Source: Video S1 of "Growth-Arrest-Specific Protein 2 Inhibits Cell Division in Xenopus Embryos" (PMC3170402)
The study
The authors ask whether Gas2, a protein with a putative actin-binding domain and a tubulin-binding domain, has a role in cell division. They inject purified mouse Gas2 protein into early Xenopus laevis embryos and compare them with embryos injected with bovine serum albumin (BSA).

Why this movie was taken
It is the BSA control for the protein injections. Eggs were fertilised and de-jellied, and one cell of each 2-cell embryo was injected in the cytoplasm with BSA in phosphate buffered saline (25 ng according to the Results); the other cell was left uninjected. Several embryos are filmed together in one field, in colour, with a 2.5x objective and no fluorescent marker. The darker side of an embryo is the animal pole, the lighter side the vegetal pole. Recorded at 1 frame per minute, about 70 frames; no clock or scale bar in the frames seen. Embryos are about 1 mm across. No label marks the treatment or injected cells; identification rests on file number and caption.

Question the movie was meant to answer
How do the cells of BSA-injected embryos behave over time, and do the cells within one embryo behave alike?

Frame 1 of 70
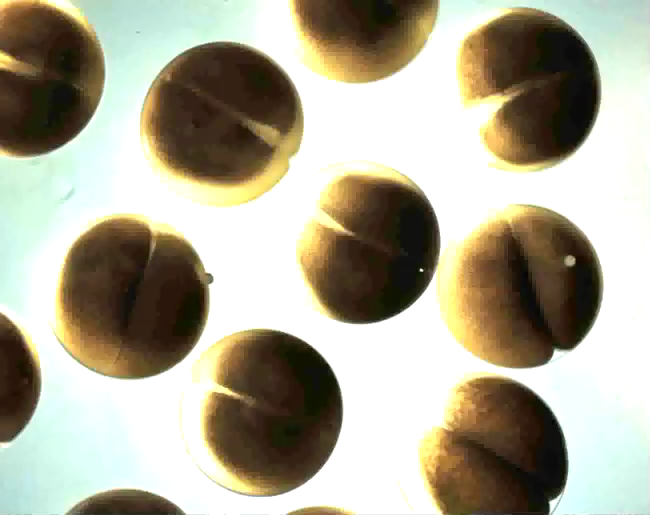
These are early *Xenopus* embryos, each dividing as a closed system on maternal stores. In this species the early cycles after the first are known to take roughly half an hour, alternating DNA replication and mitosis with almost no gap phases or growth, so each division cuts the egg into smaller cells. The spindle and its asters set the cleavage plane. Cortical actin and myosin then constrict a furrow from the pigmented animal pole toward the yolky vegetal pole, while microtubules help bring new membrane to its walls. Sister blastomeres inherit nearly the same cytoplasm and clock and normally divide almost together, so the uninjected cell is an internal control. BSA tests whether the injection, or extra protein as such, disturbs that timing, which matters because Gas2 could act on both actin and microtubules.

The embryos whose division plane is in view are at the two-cell stage: a single furrow separates two similar, dark blastomeres, and I see no definite second furrow. Pale wedges where several furrows reach the margin probably combine unpigmented new membrane with light passing through the cleft. The thin outline standing off some embryos is probably the vitelline envelope. The small bead on one embryo's edge could be cytoplasm leaked after injection, but nothing here identifies the injected cell.

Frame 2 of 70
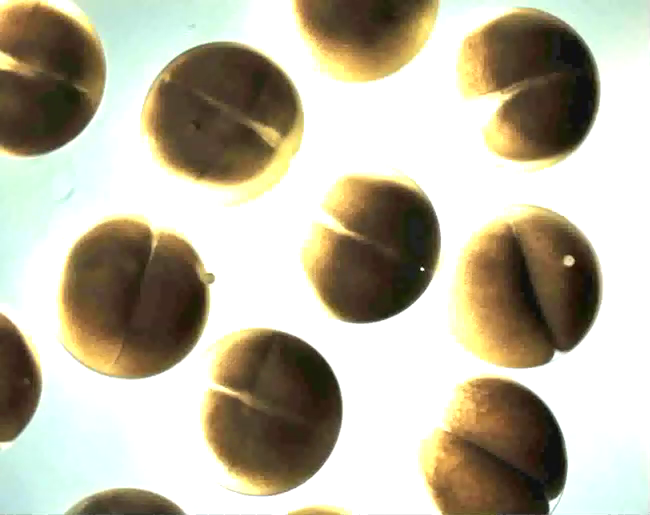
The second cleavage appears to be starting. In the embryo below the centre of the field, one of the two blastomeres now has a faint line running from near the first furrow toward the embryo's edge, roughly at right angles to that furrow. The line is probably a new contractile ring of actin and myosin just beginning to indent the pigmented cortex. The right angle fits what is known in *Xenopus*: asters centre the spindle along each blastomere's long axis, and the furrow forms across it.

The sister blastomere shows no clear matching line yet. With one-minute sampling and such a shallow groove, this could be a small lag or a furrow too faint to see, so it is not evidence of asynchrony. The other embryos show no definite second furrow; the dark spot in a blastomere of one neighbour could be concentrated pigment or an injection mark. The paler rims that seem to shrink are at least partly lost in brighter exposure, so they do not show the cells contracting.

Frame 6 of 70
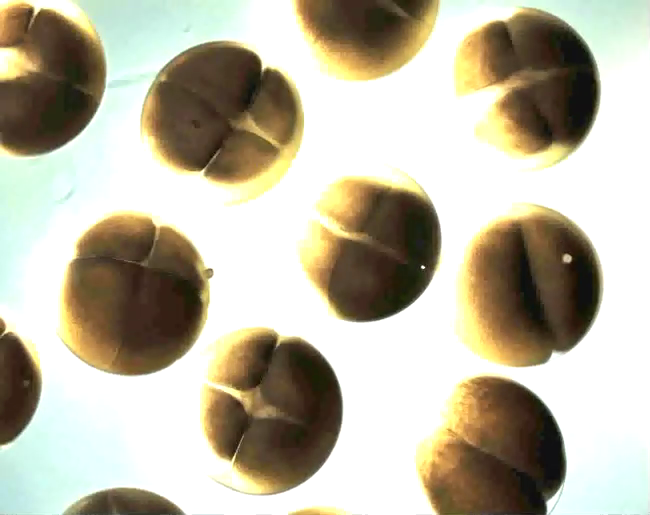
Most embryos in view are going through second cleavage, and the two blastomeres within an embryo divide nearly together. In the embryo below the centre, the lagging sister shows its furrow within about a minute or two of the first, so the earlier mismatch was small. Three other embryos (the one with the bead and two near the top of the field) cut both blastomeres by frames 4 to 5. This fits a shared maternal cell-cycle clock that the injection has not visibly disturbed.

Faint lines become deep grooves in about two minutes, presumably as actomyosin constricts the cortex. Where the furrows meet, a pale patch widens, probably unpigmented new membrane added as the blastomeres separate.

The central embryo is later: one blastomere has a furrow by frames 5 to 6, while its sister's is uncertain. Two embryos toward the right show no second furrow, which could mean later fertilisation, slower cycling or a furrow hidden by their tilt.

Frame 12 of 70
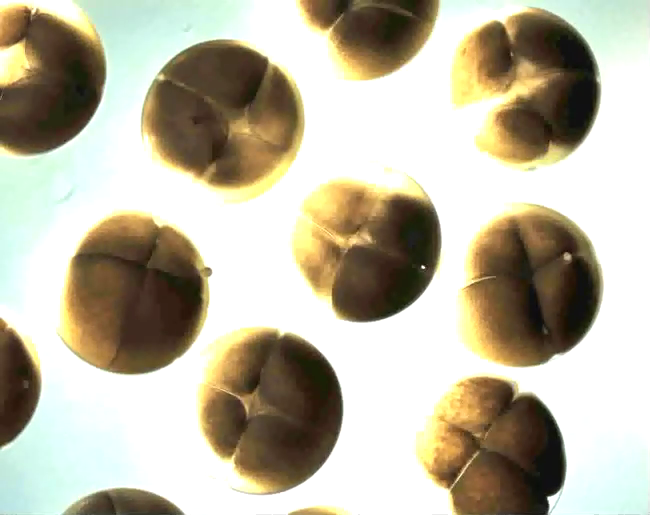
The late embryos now make the second cleavage too, so the two toward the right were behind rather than blocked or hidden by tilt. The lower one starts its furrow around frame 8, and the one with the bright spot around frames 9 to 10. In each, both blastomeres are furrowing within about one to two minutes of each other. The central embryo's uncertain sister also furrows by frame 7, and the embryo at the top edge divides in this interval.

Embryos therefore differ by several minutes, while cells within an embryo stay nearly matched. Each embryo apparently runs its own clock, probably offset by fertilisation time, though a slower cycle is not excluded. With one blastomere BSA-injected, this argues against a large delay from injection.

In the embryos that divided first, open grooves narrow to thin lines and the cells press together. Probably cortical tension relaxes after mitosis and cadherin-based adhesion closes the cleft. No third cleavage is visible yet.

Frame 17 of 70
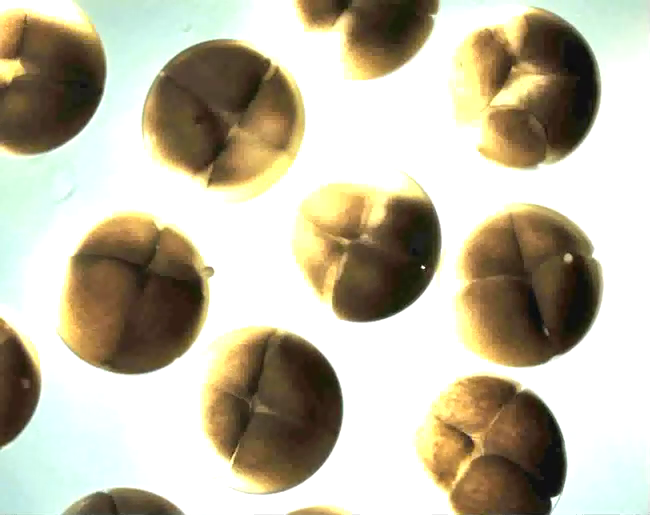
The embryos are mostly between divisions. Blastomeres finish separating from the second cleavage and settle against each other, and I see no definite third-cleavage furrow. That fits the roughly half-hour cycle known for this species: the earliest embryo began its second furrow around frame 2, so its nuclei are probably replicating DNA or nearing mitosis now.

The embryos are at different points in this settling. In the early embryo below the centre and the one above and to the left of centre, the pale junction shrinks as the cells press together, probably through relaxing cortex and growing adhesion. In the upper-right embryo, two blastomeres separated by an open gap at frame 12 meet by about frame 14, leaving pale, presumably unpigmented, surface between them. The late lower-right embryo instead opens a wider pale junction, while the top-edge embryo's cleft deepens, suggesting continued ingression and membrane addition.

No cell visibly runs ahead of its siblings, but this quiet phase tests synchrony weakly.

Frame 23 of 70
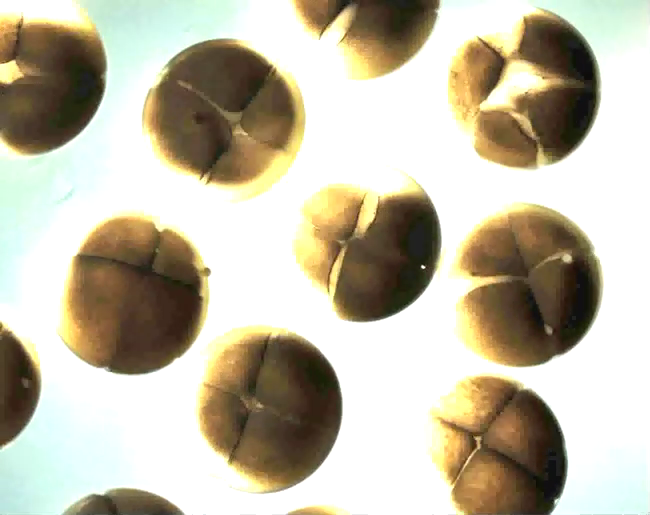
The embryos remain between second and third cleavage, reshaping their contacts, and I see no definite new furrow. In the lower-right embryo, four rounded blastomeres flatten together and their pale junction shrinks, probably as cortical tension falls and adhesion spreads. Elsewhere unpigmented surface becomes more exposed: pale strips open along both arms of the second-cleavage boundary in the central embryo, the same boundary whitens in the bright-spot embryo, and a pale line returns along part of the first-cleavage boundary in the embryo above and to the left of centre. The likely cause is continued insertion of new membrane, with pigmented cortex drawing back from the boundary; seepage of fluid between cells could contribute.

In the bead embryo, the first-cleavage boundary fades almost completely between the two larger cells, while the same boundary between the two smaller cells and the second-cleavage boundary stay sharp; the first boundary in the central embryo's dark half fades more mildly. Tight apposition would flatten a groove this way, but partial regression of the first furrow is possible. So a furrow that looked finished does not prove that its cells are fully separate. The third cleavage should help distinguish these, although it is normally roughly equatorial and may be hidden from above.

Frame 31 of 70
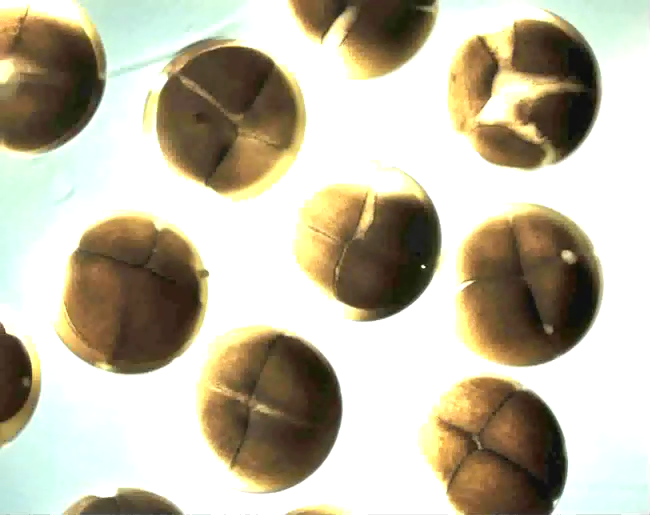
Third cleavage is probably beginning in several embryos. By frames 30 to 31, the bead embryo, the central embryo and the one above and to the left of centre draw their pigmented cells inward, leaving a crescent along one margin, and the upper-left-edge embryo shows a pale rim. The third furrow normally runs near the equator, so from above, a tilted embryo would show it as an arc parallel to its edge. About 25 to 28 minutes after second cleavage fits one cycle. Blastomeres rounding up for mitosis, or a surface contraction wave, could look similar, and partial views cannot yet test synchrony between cells.

Until then, adhesion probably keeps closing older clefts: the bright-spot embryo seals its pale gap from the centre outward. The embryo below the centre instead exposes more pale membrane along its first-cleavage boundary.

In the bead embryo's larger pair of cells the first-cleavage boundary stays almost unseen, but a notch opens where it reaches the margin. The first furrow therefore still separates cells there, which favours a flattened boundary over full regression, without excluding regression nearer the animal pole.

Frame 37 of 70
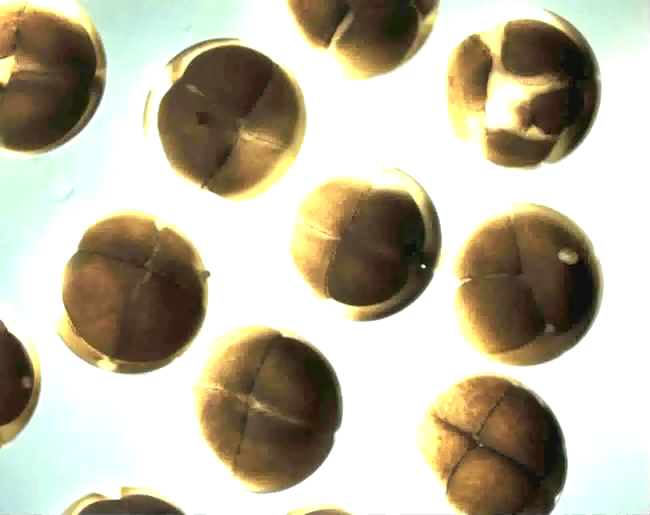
Third cleavage is now well supported in the earlier embryos. In the central embryo, the pigmented animal cells draw away from the pale vegetal region, and the crescent between them widens and becomes a sharp curved edge. This fits an actomyosin furrow near the equator, seen obliquely. Both animal cells in its darker half retract together, so I see no large lag between these siblings. The embryos above and to the left of centre and at the upper left edge show similar margins, and narrower pale rims appear in the upper-right, top-edge and below-centre embryos between about frames 32 and 36. The latest two only begin: a sharp edge forms across both lower cells of the bright-spot embryo at frames 36 to 37, and the lower-right embryo shows a first trace.

As the new furrow forms, the central embryo's pale second-cleavage strips close steadily, probably because animal cells change shape and press together. The first-cleavage boundary between two dark cells of the embryo above and to the left of centre also closes, from a bright line to a remnant.

In the bead embryo's larger pair, a short pale line marks the faded first-cleavage boundary again, but only near the animal centre. That supports two closely pressed cells there more than a regressed furrow.

The upper-right embryo keeps a broad pale area between its pigmented patches, so loose contact there accompanies cleavage rather than replacing it.

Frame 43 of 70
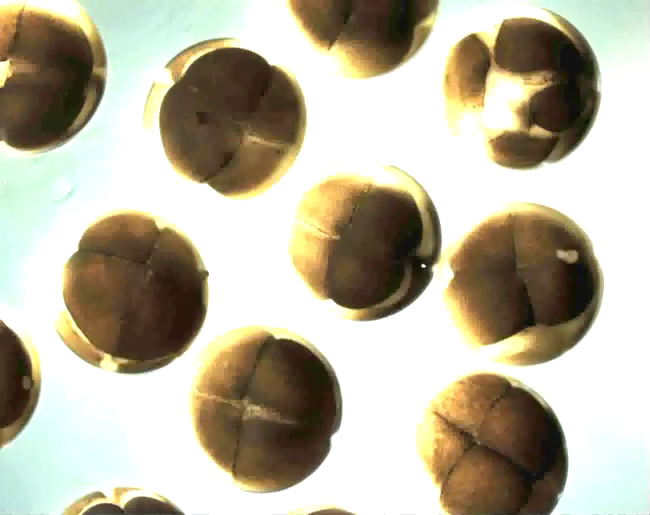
Third cleavage now proceeds in the two late embryos. In the bright-spot embryo, the two lower pigmented cells pull away from the pale vegetal region together, and by frames 40 to 41 a sharp edge bounds both, with a dark cleft deepening between them. Its edge first appeared at frames 36 to 37 and its second furrow around frame 9, so this cycle took about 27 minutes. That fits its lateness being mostly an inherited offset rather than much slower cycling. The lower-right embryo, which made its second furrow slightly earlier, draws its pigmented cells away from a pale rim from about frame 38, and by frame 40 an edge separates an outer, probably vegetal, cell at one margin.

In the central embryo, the notch between the two retracting animal cells deepens, probably as cortical tension rounds each one up. It lies where the first furrow meets the margin, so those cells remain distinct there although their shared boundary is hardly visible. Meanwhile the top-edge embryo closes its pale cleft, presumably by adhesion.

In the bead embryo, the second-cleavage boundary running toward the bead also fades, and the embryo above and to the left of centre loses almost all of its first-cleavage line between two dark cells. Fading therefore affects boundaries from both divisions and more than one embryo, which favours flattening by close contact over failure of one furrow.

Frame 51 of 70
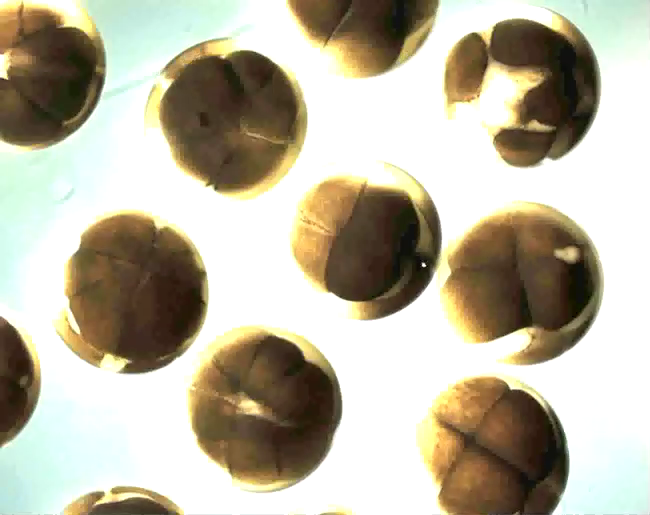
Fourth cleavage begins in the earlier embryos, and it shows that cells within an embryo are still closely synchronous. In the embryo below the centre, the animal cells are undivided through frame 48. By frames 50 to 51 new furrows cross both upper cells and at least one lower cell, about a minute apart; the paler fourth cell is uncertain. These grooves run inward from the margin, as expected for the near-vertical fourth cleavage. About 48 minutes have passed since this embryo's second furrow, enough for two cycles of about 24 minutes; its third furrow showed only as the thin rim at one margin, which widened into a crescent in the last minutes.

The embryo above and to the left of centre furrows one dark cell from frame 49, while the dark cell across the first-cleavage plane is still uncut at frame 51. The upper-left-edge embryo cuts the cells on both sides of that plane by frames 50 to 51. The bead embryo starts one faint groove at its margin, away from its older boundaries.

In the central embryo the inner edges of the animal cells straighten and the notch between them becomes shallower, probably as they press together after mitosis. It, the bright-spot embryo and the lower-right embryo show no clear fourth furrow, which fits their later second cleavage.

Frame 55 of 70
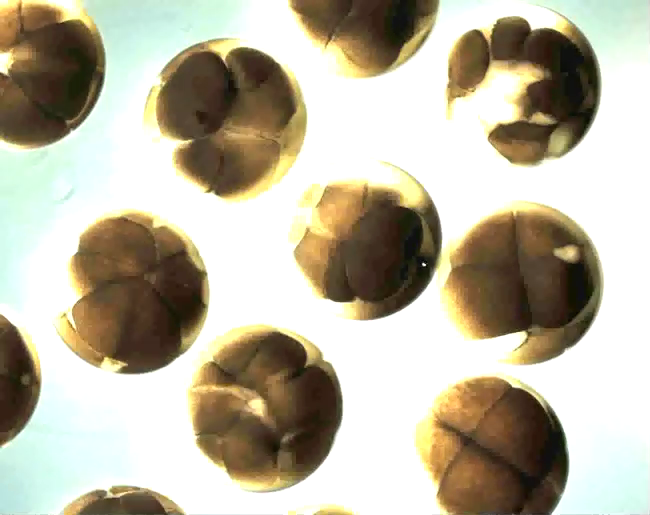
Fourth cleavage spreads to more embryos, and the central one joins it late but with its cells well matched. A faint arc crosses its dark half at frame 53 and becomes a deep furrow by frame 54, running across both animal cells without a break at the hidden first-cleavage boundary. Meanwhile both cells of its paler half draw in and expose new pale margins. Its third furrow appeared around frames 30 to 31, so this cycle took about 23 minutes.

In the embryo below the centre, shallow grooves become clefts around smaller, rounded cells, presumably as actomyosin finishes constricting the cortex. The bead embryo now cuts sharp furrows at new positions on both sides of its faded boundaries. As a result, a broad lower cell seems to span the first-cleavage plane and another, near the bead, the second-cleavage plane. Each could be two daughters pressed so closely that their older border is hidden, or one cell if that border had failed.

Above and to the left of centre, a new furrow enters an uncut dark cell from frame 52 and reaches the middle by frame 54, about three minutes after its counterpart across the first-cleavage plane. Its older second-cleavage border persists beside it. The upper-right embryo's uppermost pigmented patch splits in two by frame 54, so it was a cell still able to divide, despite the exposed pale surface. The bright-spot and lower-right embryos still show no clear fourth furrow.

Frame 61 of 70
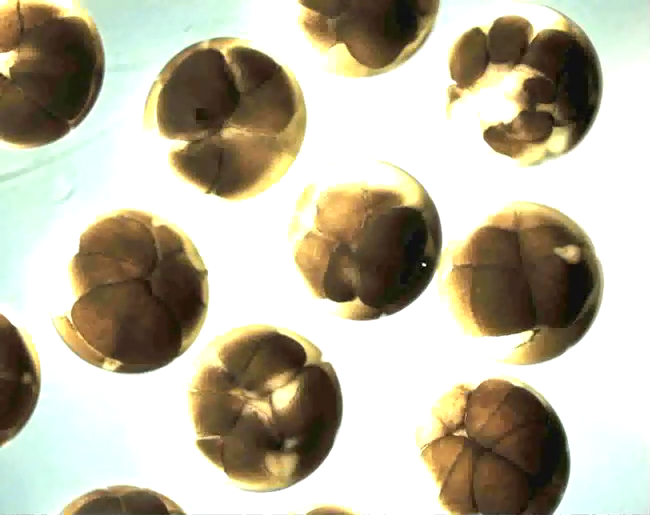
Fourth cleavage now reaches the late lower-right embryo, again with its cells closely matched. A faint groove appears in one upper cell around frames 58 to 59. By frame 60 furrows cross cells on both sides of the first-formed borders, and the cells round up around a small pale gap. About 51 minutes separate this from its second furrow, or two cycles of roughly 25 minutes, so it was late but not slow; its third furrow fell between, near frame 38.

In the bright-spot embryo, pigmented areas draw back from the upper and left margins by frames 60 to 61, probably as its next furrows start.

The embryos that divided earlier widen pale patches between daughters, especially below the centre, presumably by membrane insertion along ingressing furrows. In the upper-right embryo, patches split one after another: a small piece pinches off the left patch at about frames 56 to 57, the lowest splits from about frame 57, and a dark border isolates the one beside it by about frame 60. Its cells thus start within about three to six minutes of the uppermost patch, so synchrony there may be looser, or some furrows were seen late.

The bead embryo's broad lower cell shows no internal border where the first furrow ran. That border had already faded before the new furrows formed around it, so nothing was lost in this interval; close contact remains likelier than regression.

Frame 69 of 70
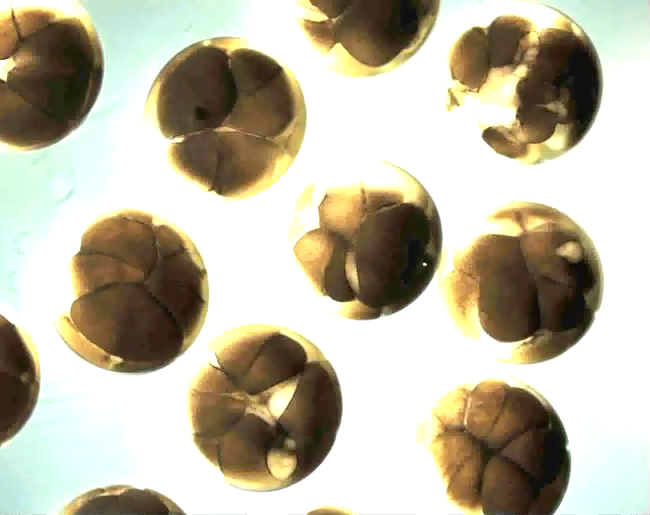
The bright-spot embryo completes the sequence with its fourth cleavage, in which cells on both sides of its first border act nearly together. Its pigmented cells pull in from the upper margin first, and by frames 63 to 64 a sharp edge separates rounded dark cells from paler outer cells along the upper and left margins; the older borders continue through the pale parts, as expected if a new furrow cuts across them. In the half with the spot, a border from the four-cell junction deepens by frames 65 to 66; it may be the faded second-cleavage border reopening rather than a new furrow. With the retraction starting at frames 60 to 61, about 24 minutes after its third furrow, this embryo kept its late offset without slowing much.

Elsewhere, cells remodel after division. The central embryo widens a pale cleft between daughters by frame 66, probably through membrane insertion, while the embryo above and to the left of centre narrows its gaps and the lower-right embryo closes its central one, presumably by adhesion. I see no clear fifth cleavage, as expected about 20 minutes after the earliest fourth furrows.

Overall, BSA leaves cells within most embryos closely synchronous, arguing against a large effect of injection. Older borders remain hidden inside the broad cells of the bead, central and above-left embryos. Because this recurs, close contact between daughters is the likelier reading, but incomplete separation remains possible.

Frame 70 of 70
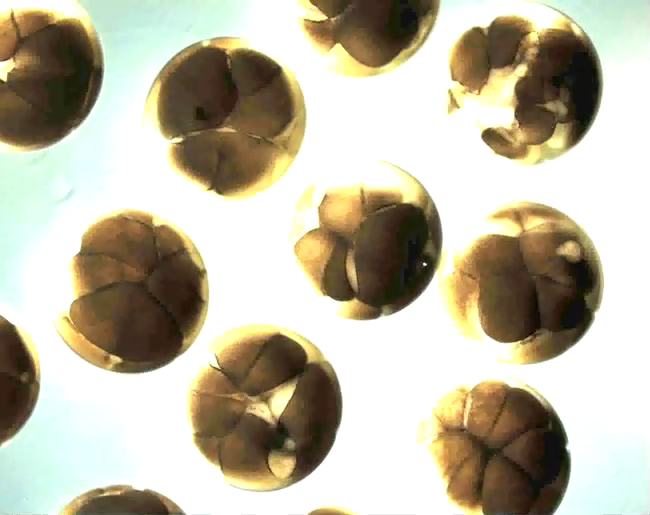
The embryos stay in the quiet phase after fourth cleavage, and no new furrow or clear change in cell contacts appears in this last minute. The central embryo's cleft and the pale gaps in the embryo below it stay open. That fits cells between divisions: the earliest fourth furrows are about 21 minutes old, and the span from second to fourth cleavage averaged about 23 to 26 minutes per cycle, so the recording probably stops just short of fifth cleavage.

The bead, central and above-left embryos each still show a broad smooth cell across the old first-cleavage plane, flanked by fourth-cleavage furrows. A missing surface line repeated in several embryos is weak evidence of failed division and could be ordinary close contact, though only a later cleavage or a section could settle it.

The control therefore shows near-synchronous cleavage within most embryos and offsets between them. It cannot exclude small effects of injection, because the injected cells are unmarked and many furrows are hidden.

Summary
The early *Xenopus* embryo cuts its stored cytoplasm into smaller cells, driven by a maternal cell-cycle clock known from other work. Actomyosin presumably constricts each furrow, new pale membrane probably lines it, and adhesion then seals the cleft.

At frame 1, the embryos in clear view had two cells. Second cleavage began around frame 2 in the earliest embryo and frames 8 to 10 in the latest. Clefts then opened and mostly resealed, with no definite new furrows, until about frame 30. Third cleavage showed as pigmented cells drawing away from the paler vegetal region, at frames 30 to 31 in the central embryo and several others, as thin rims by about frame 36 in more, and from frames 36 to 38 in the late bright-spot and lower-right embryos. Fourth cleavage began around frames 49 to 55 in the earlier embryos, 58 to 60 at lower right and 60 to 64 in the bright-spot embryo. Second to fourth cleavage took about 46 to 53 minutes, or 23 to 26 minutes per cycle. No fifth cleavage was clear by frame 70.

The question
The movie partly answers it. Embryos in this BSA control keep cleaving, and cells within most embryos behave alike: visible siblings mostly furrow within about one to two minutes of each other, while different embryos are offset by several minutes. Frames 2 to 12 show this for second cleavage, frames 30 to 43 for paired animal cells at third, and frames 49 to 66 for fourth. At fourth cleavage, two cells across the first-cleavage plane in the embryo above and to the left of centre differed by about three minutes (frames 49 and 52), and the upper-right embryo's patches by about three to six (frames 54 to 60). Unmarked injected cells, hidden furrows and broad cells without visible borders leave small delays or incomplete division possible. The movie alone says nothing about Gas2.

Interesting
1. Older borders disappear while new furrows form beside them. The bead embryo's first-cleavage border faded between its larger cells by frame 23, showed briefly near the centre around frame 37, and was hidden at frame 70; its second-cleavage border toward the bead also faded. The first border vanished similarly in one half of the central embryo and of the one above and to its left. Fourth furrows then left a broad smooth cell across each hidden border. Notches stayed where the first furrow met the margin in the bead and central embryos, and the pattern recurs, so close contact is likelier than furrow regression, with moderate confidence. Membrane and DNA labels, plus a tracer in the injected cell, would show whether cytokinesis failed, and in which half.

2. The upper-right embryo exposes a broad pale area between compact pigmented patches, from frame 12 onward, yet its patches still divide. This could mean weak adhesion, excess new membrane or damage. The exposure is clear, its cause is not. Cadherin and surface-membrane labelling, with uninjected siblings, could separate these.

3. Late embryos stay late. The lower-right embryo took about 51 minutes for two cycles and the bright-spot embryo about 52, against 46 to 49 in the others. Fertilisation time probably sets most of the offset, with modest differences in speed; other work reports about 5% variation in period between embryos [PMC3921120]. Moderately sure; timed fertilisations at controlled temperature would test it.

